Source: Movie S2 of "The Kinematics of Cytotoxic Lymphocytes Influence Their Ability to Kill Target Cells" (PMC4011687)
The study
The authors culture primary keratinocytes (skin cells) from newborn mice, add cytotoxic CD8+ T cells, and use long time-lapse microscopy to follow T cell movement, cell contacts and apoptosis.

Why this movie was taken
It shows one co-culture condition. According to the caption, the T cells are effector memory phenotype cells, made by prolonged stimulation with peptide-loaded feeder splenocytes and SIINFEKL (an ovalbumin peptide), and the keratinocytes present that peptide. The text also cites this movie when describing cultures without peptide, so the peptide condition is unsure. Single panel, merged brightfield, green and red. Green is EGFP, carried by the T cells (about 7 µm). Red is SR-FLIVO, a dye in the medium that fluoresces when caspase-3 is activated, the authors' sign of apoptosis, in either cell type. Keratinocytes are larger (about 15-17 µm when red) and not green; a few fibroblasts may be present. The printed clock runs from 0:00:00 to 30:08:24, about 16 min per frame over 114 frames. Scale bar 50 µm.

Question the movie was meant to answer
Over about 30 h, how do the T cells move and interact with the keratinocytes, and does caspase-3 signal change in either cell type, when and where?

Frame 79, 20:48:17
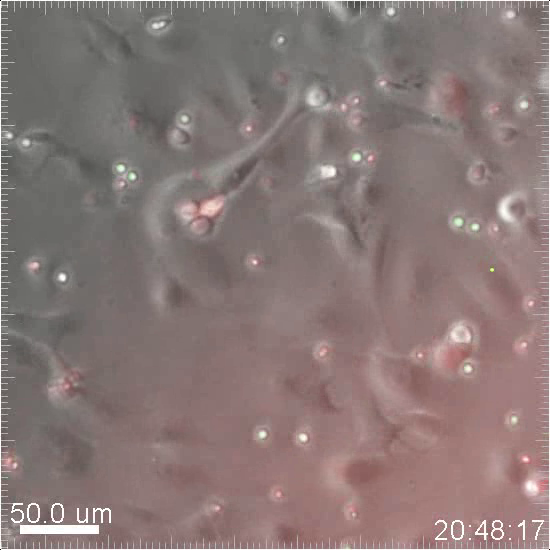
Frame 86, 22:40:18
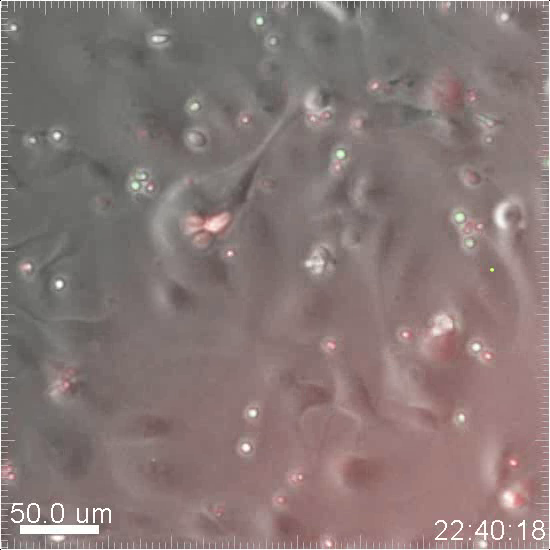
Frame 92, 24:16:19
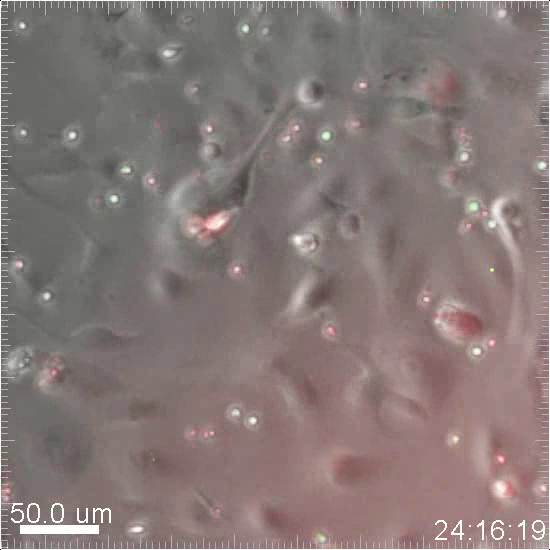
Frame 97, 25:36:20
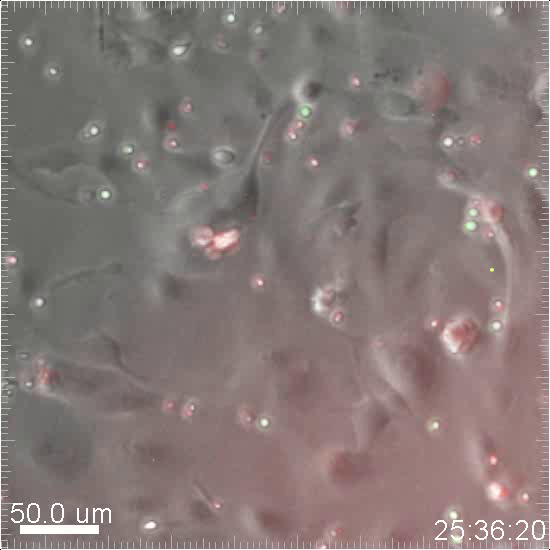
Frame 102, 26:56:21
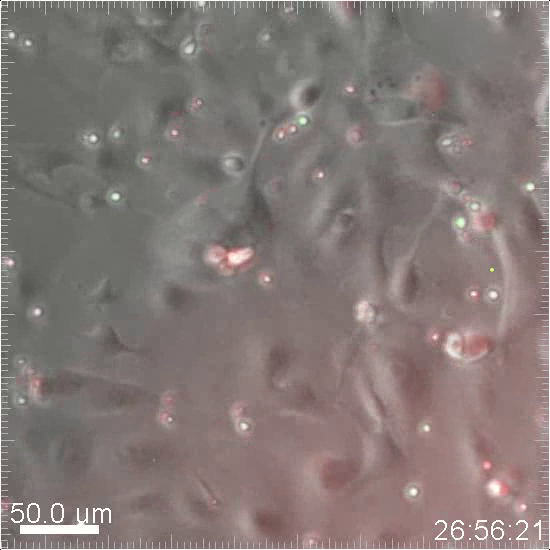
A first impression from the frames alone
The most-contacted keratinocyte, or its neighbour, blebs violently and then carries internal caspase signal hours after the T cell has gone. Frames: after the T cell separates (about 20:48-22:40), the partner crawls FLIVO-negative. At 24:48 a large, roughly 30 µm outline with blebs round its whole edge appears where the partner met an elongated neighbour. By 25:36 it has become a crescent-like compact body with a FLIVO-positive spot, which stays small, bright and mobile to the end. Knowledge: the same group's later work reports many hours of attachment before death, so a delayed response is plausible. Inference: this could be delayed injury after about 13 h of cumulative contact, sublethal caspase activity in a cell that survives, or a cell blebbing as it wraps a corpse. The notes favour debris, but blebbing just before the signal appears in the outline deserves a direct test. Partner and neighbour identities could be swapped at the meeting.

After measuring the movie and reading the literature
Skin-culture cell picks up a red body
In one event, a cell that seemed to switch on its own death signal hours after a T cell left had reached an already red, T cell-sized body and moved off with it, although a small signal of its own is not excluded.

The test that would settle this, a clean measure of red signal before and after, came out inconclusive. After contact the signal scatters: of 18 frames, 5 exceed the earlier maximum, 4 lie within the earlier range and 9 fall below it, with a run of four high frames at 103-106. A faint pink spot is also visible inside the partner in frame 97 while the red body is still outside. A small caspase signal of the partner's own is therefore possible, and I have lowered my confidence.

The sequence of images still favours a simpler event. A separate T cell-sized red body lies below the partner in 11 of 11 frames from 86 to 96, and the partner is at background in all 10 frames measured before contact. In frame 96 the partner reaches the body, in 97 it abuts it, in 98 the body is at its edge, and in 99 over or inside it. Afterwards red remains in or on the partner and no comparable body is left behind. An independently located partner centre closes from 83-101 px away to within 17 px in all 16 frames from 99 on, though the later red positions were picked near the partner. One red body was picked up in this one event; this does not show how common it is.

The violent-looking outline is a single frame. The neighbour contracts, the partner reaches it, and at 24:48 the outline is ruffled; one frame later the neighbour is smooth, and by the next it is flattening. No clear red signal accompanies it. It is not evidence of death.

Activation controls at the same aperture rise more: an S2 cell from 1805 to 10438 and an S5 cell from 588 to 5234. Measured from the start of their windows the rises are only 2.4 and 2.8 fold, and the S5 value later falls. They argue against a large activation here, not a small one.

Untested are whether the body is a dead T cell, whether it is inside, and whether the carrier is a keratinocyte or a contaminating phagocyte. Two S7 cells carry red bodies in a similar way; the S4 and S5 regions checked showed no clear uptake.

The paper does not describe the event in the passages read or plot it in Figs 2, 3, 5, 6 or 8. Corpse uptake by mouse skin epithelial stem cells is known. The modest lesson is that a small red spot in a moving cell can be cargo.

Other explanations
Pickup plus some activation in the partner itself: about 13%. For: the faint inner spot in frame 97 and the 103-106 rise. Against: the spot is in one compressed frame, no lasting rise follows, and the cell remains motile. Activation alone, with the body incidental: about 4%. For: long intermittent earlier T cell contact. Against: the visible hand-off of a body whose old place is then empty. For the frame-94 outline alone: partner spread over or superposed on a contracting neighbour, about 60%; neighbour ruffling alone, about 35%; early apoptosis, about 5%. A 16-min interval cannot separate the first two. Attachment versus engulfment cannot be separated.

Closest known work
Nearest opened: PMC11390485, mouse hair follicle stem cells engulf apoptotic corpses in vivo and in culture. Same: skin epithelial-lineage cells taking up corpses. Differs: there carrier, cargo and uptake are identified; here none is proven, and the cargo is probably an added T cell. Also opened: PMC5712531, epithelial cells and fibroblasts long known to clear apoptotic cells. PMC6796833 was seen only as a search result. For the rejected reading: PMC8410835 (opened), additive sublethal CTL hits in tumour cells, damage half-life about 57 min. PMC5520949 (keyword passages only), same group's later assay; those passages do not mention uptake. Left as new: nothing established beyond one unproven example in a T cell-keratinocyte assay.

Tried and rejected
Backward tracking before frame 69 jumps between bodies; two forward control tracks merged with the big red cluster and were discarded. The r=16 aperture is unstable after contact. My earlier positive controls used larger apertures than the body, so the 4-10 fold contrast was dropped and they were rerun at r=11. The blank grid maximum (95th percentile 1766) was not used as a threshold because the sampled area may include real red bodies. S3 is not a cleaner copy of the field. Not possible with these files: raw red channel, z-sections, cell-type markers, shorter interval.

